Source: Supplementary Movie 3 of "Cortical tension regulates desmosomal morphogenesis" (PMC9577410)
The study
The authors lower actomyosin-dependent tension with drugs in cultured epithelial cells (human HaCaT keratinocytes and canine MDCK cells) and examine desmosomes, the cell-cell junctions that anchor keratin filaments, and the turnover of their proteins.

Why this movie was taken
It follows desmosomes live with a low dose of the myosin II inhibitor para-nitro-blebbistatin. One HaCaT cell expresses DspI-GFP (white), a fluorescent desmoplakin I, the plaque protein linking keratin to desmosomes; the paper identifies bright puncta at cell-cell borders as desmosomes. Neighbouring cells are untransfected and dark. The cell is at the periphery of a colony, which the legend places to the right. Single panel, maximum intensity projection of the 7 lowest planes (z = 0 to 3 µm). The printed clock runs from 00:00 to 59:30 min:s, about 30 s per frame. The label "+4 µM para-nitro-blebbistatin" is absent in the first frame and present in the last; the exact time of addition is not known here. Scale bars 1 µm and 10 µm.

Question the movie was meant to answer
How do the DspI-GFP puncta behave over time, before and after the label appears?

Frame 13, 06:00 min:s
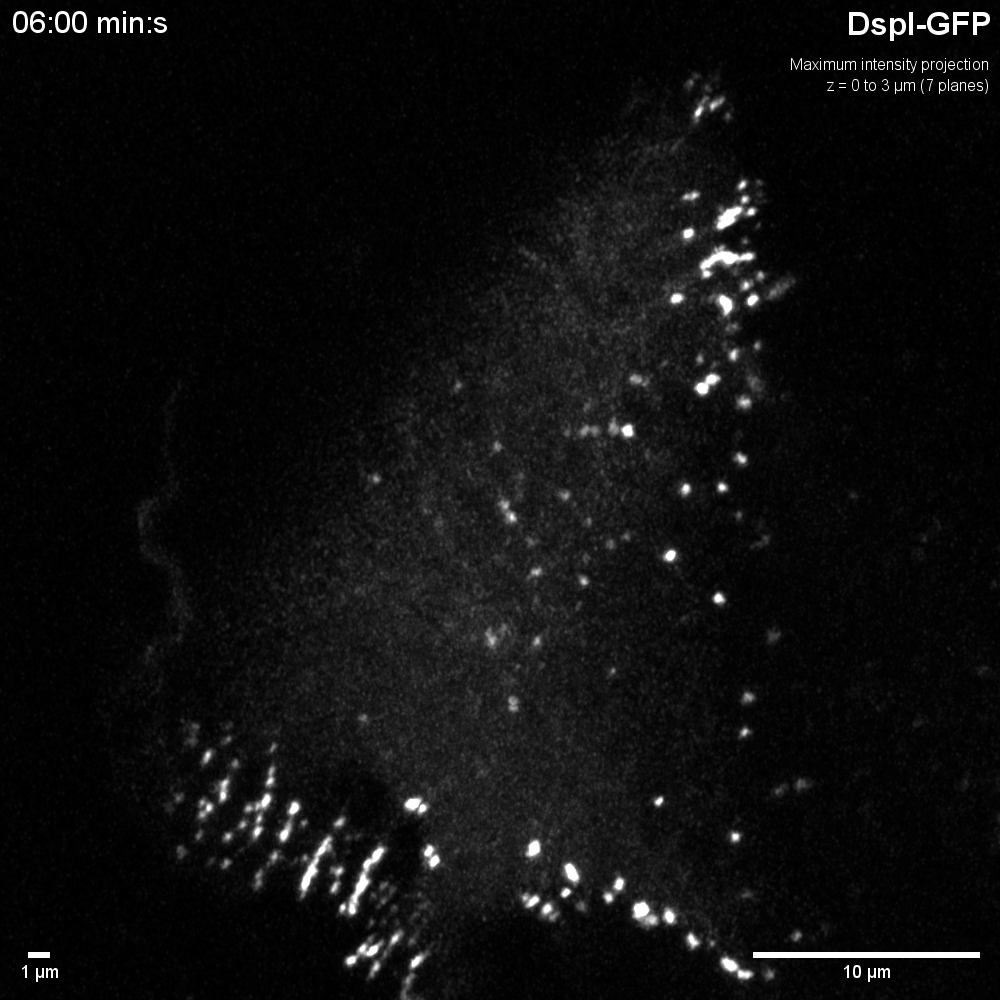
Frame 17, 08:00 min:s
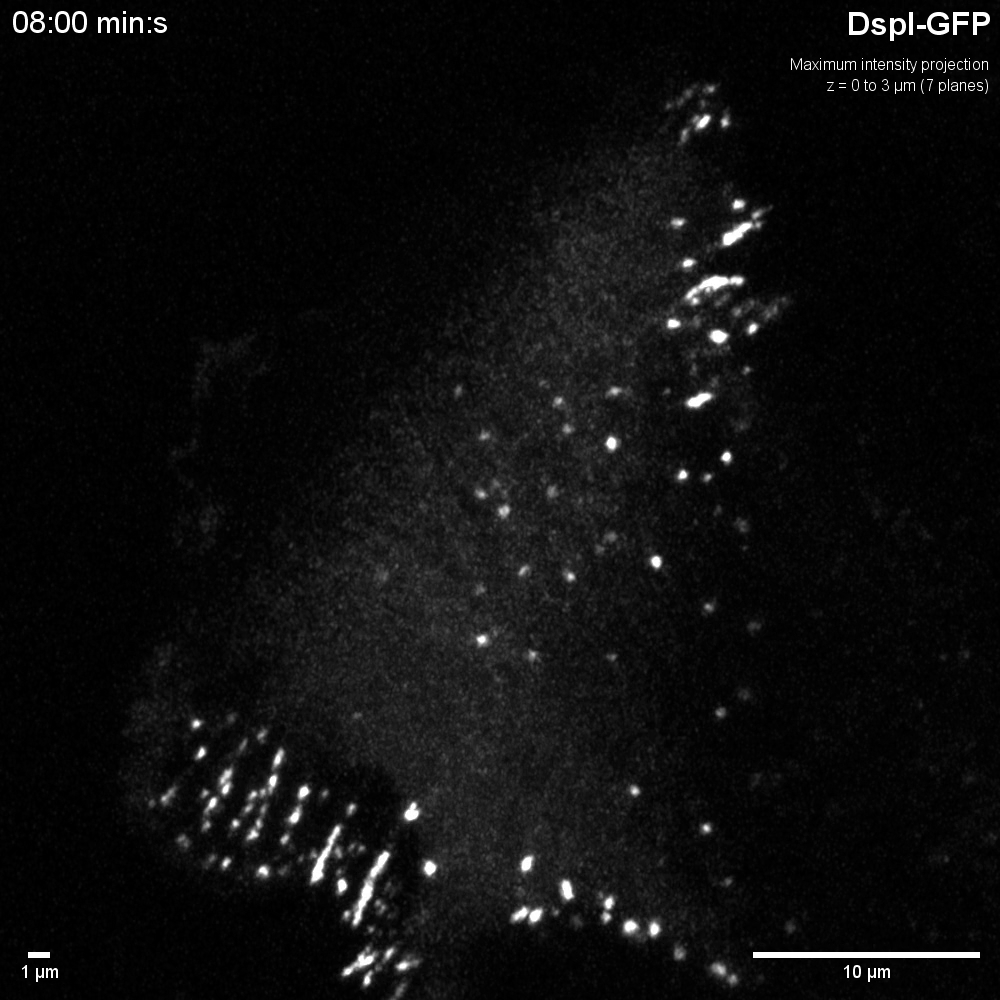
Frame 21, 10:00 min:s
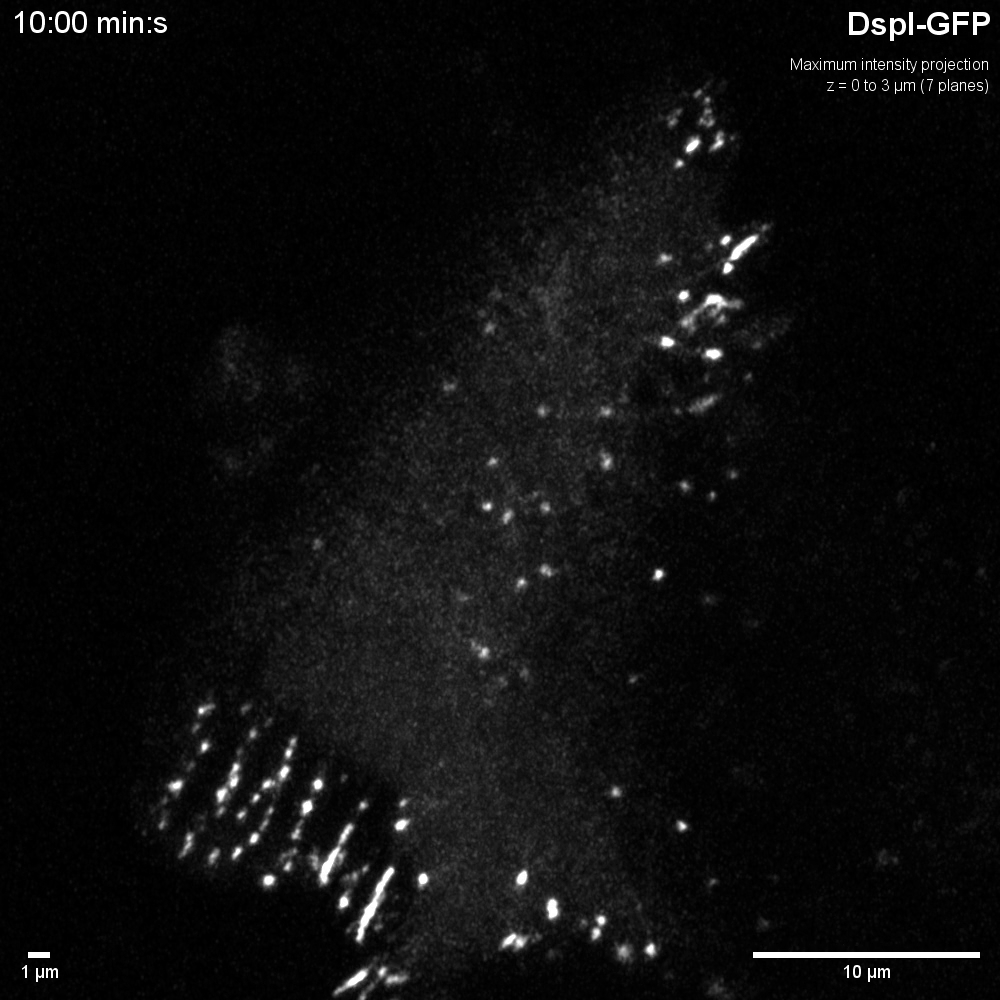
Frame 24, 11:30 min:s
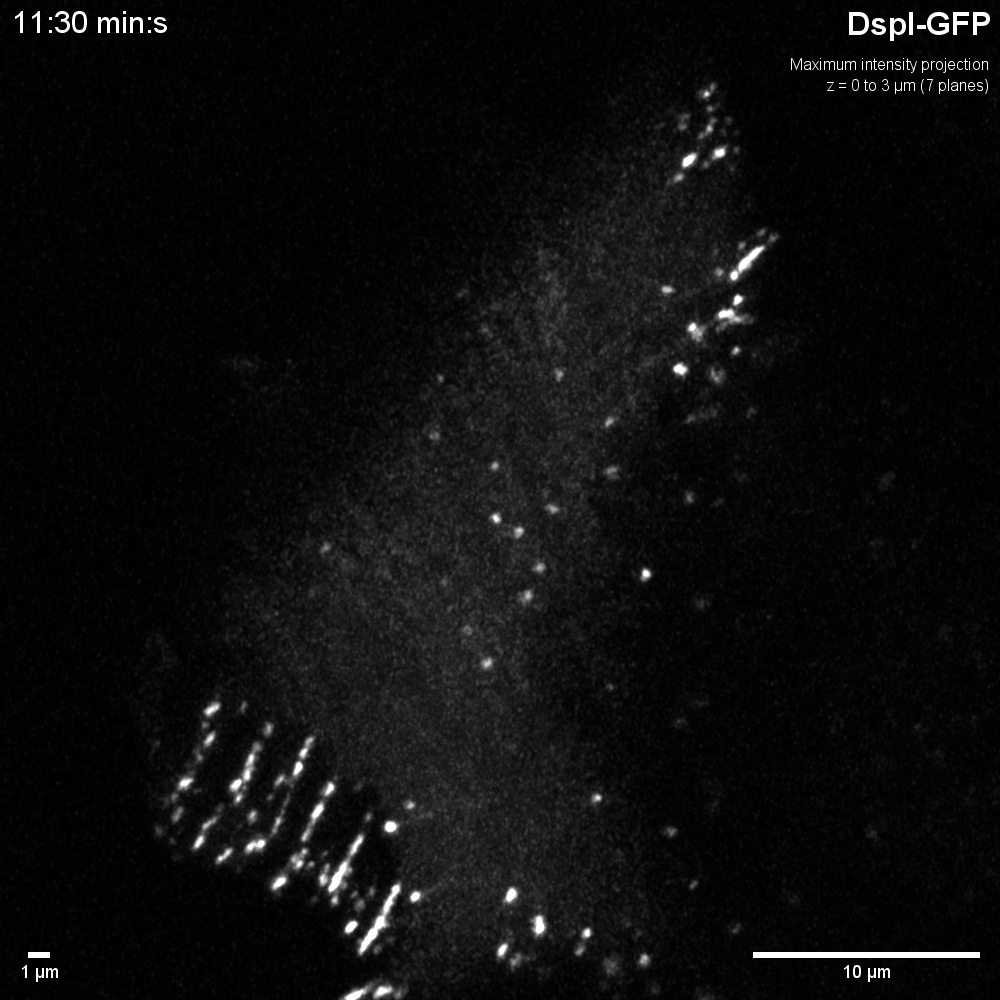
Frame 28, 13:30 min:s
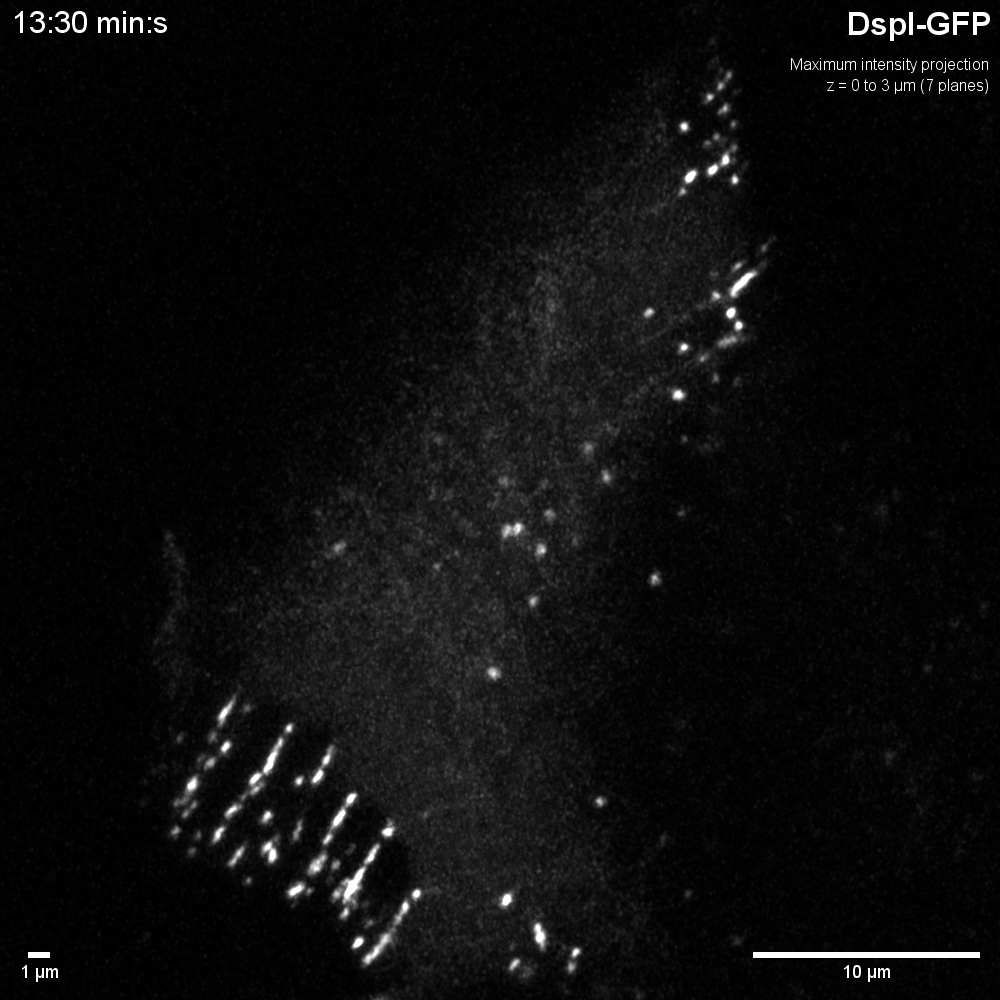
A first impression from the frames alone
The border empties before the drug and refills near its original place half an hour later. The mid-border chain fades by about 11:30, before any label. The border stays nearly bare until about 49:00, then a beaded line appears close to where the first chain lay. The cell's diffuse signal draws in and later spreads back on the same side. This looks like a reversible contact zone. Possible causes are desmosome disassembly and rebuilding, a border lifting and resettling in the 3 µm slab, or a neighbour sliding under and back. Refilling under inhibitor could also be relaxation of the retracted cell.

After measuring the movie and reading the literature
Cell border may leave imaged slice, then return
In one skin cell, one border draws inward and loses most of its visible attachment spots, then shows a similar row half an hour later; a sloping, overlapping edge moving out of and back into the thin imaged layer is the likeliest but untested cause.

What decides this cannot be tested here: nothing above 3 µm was recorded, the neighbour is dark, and no matched vehicle movie exists. A paired test for defocus also came out against my preferred reading.

The observation itself holds, for one border of one cell. The colony-side chain of desmoplakin spots fades between about 6 and 12 min, before the inhibitor label at 15:00. Spot signal falls from 69-83 to below 3, stays low for over half an hour and returns to 68 by the end. The cell's diffuse edge draws in by 5-6 µm and later spreads back along the upper half, not the lower. Followed singly, 9 of 9 spots move inward by 1.4-3.0 µm; 6 of 9 fall below half brightness and 3 stay bright. So the emptying is part fading and part inward travel. The new line lies close to the old one above and 1-4 µm further inward below.

The likeliest meaning is geometry. The authors' plane-by-plane figure of this cell at time zero shows a steep overhang: the chain is seen mainly at 2.5-3 µm, the ceiling of the imaged slab, while the outline at the glass is concave. The emptied cell resembles that basal outline. The low-lying array at the lower left does not fade before the drug. Late in the movie 3 of 4 followed outer spots are broad, as objects entering from above would be.

Against it, 5 of 6 fading spots became narrower, not broader, and the outer-first order is only a trend (p = 0.17). The inner returning spots are narrow and staggered, which fits new clusters. Yet spots dimmed by a real one-frame focus dip at frame 31 did not broaden either (26 of 70 dimmed), so width cannot decide.

Focus drift alone is unlikely: that dip dims low and central regions too, whereas the slow loss spares them. A small focus change at frames 119-120 may add to the final rise.

None of the three other movies tests the event. The paper notes that these cells overlap and comments on other puncta in this movie; Figures 3, 4 and 9 do not show this time course. The nearest paper, PMC7010626, describes new clusters at such margins and guards against particles crossing focus.

I put 60% on retraction and height for the emptying and 50% for the refilling. True dismantling and rebuilding of the same zone stands at 18%. The drug's role in the return is untested.

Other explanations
1. True disassembly then rebuilding: about 25% for the loss, about 40% for the refill. For: no paired broadening (5 of 6 narrower), narrow staggered arrival; new clusters form at such margins. Against: the lost chain lay at the slab ceiling at time 0; 3 of 4 outer returning spots are broad.
2. Whole-field focus drift as main cause of the loss: about 10%. The one-frame dip at frame 31 is a positive control: lower left 270 to 178, inner 59 to 40, upper right 113 to 70, while the basal left margin brightens. The pre-drug loss spares lower left and inner spots, though upper right does fall (240 to 113). At frames 119-120 mid (107.5 to 123.3) and upper right (359 to 384) rise together, so a small late focus change is possible.
3. Inward travel alone: contributes, since 3 of 9 spots stayed bright while moving; cannot explain the 6 of 9 that faded in view.
4. Bleaching: below 2%; other regions persist and this one returns.
5. Drug as cause of the loss: excluded by order if the label marks addition. Drug as cause of the return: cannot tell.

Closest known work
Nearest: PMC7010626 (passages opened). Same: HaCaT colony margins, nascent desmosomal clusters, desmosomes in upper planes of overlapping cells, and a check of planes above and below against particles moving through focus. Different: no emptying and refilling border and no myosin inhibitor in the passages read. What is left as new is a single example of one border emptying and refilling, cause untested.
PMC9577410 (source; passages, supplement, Figures 3, 4, 9 opened): same cell and its slope at time 0; no time course of this border.
PMC4090201 (passages opened): blebbistatin on desmoplakin-null keratinocytes, no change of E-cadherin or alpha-catenin localisation; no border refilling.
PMC3907498, PMC3747223 (titles and openings only): desmosome assembly/disassembly and FRAP.

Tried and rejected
Claim that fading spots broaden: withdrawn after the paired test (1 of 6). Claim that outer spots go first: only a trend (p = 0.17, n = 9). Whole-field focus loss as sole cause (frame-31 control). Bleaching. Automatic linking was noise-dominated and not used; a check gave no output; some faint seeds in a check jump between spots, so fading claims rest on a check. Searches gave no closer match. A full-height stack and a vehicle series would be needed and are not available.

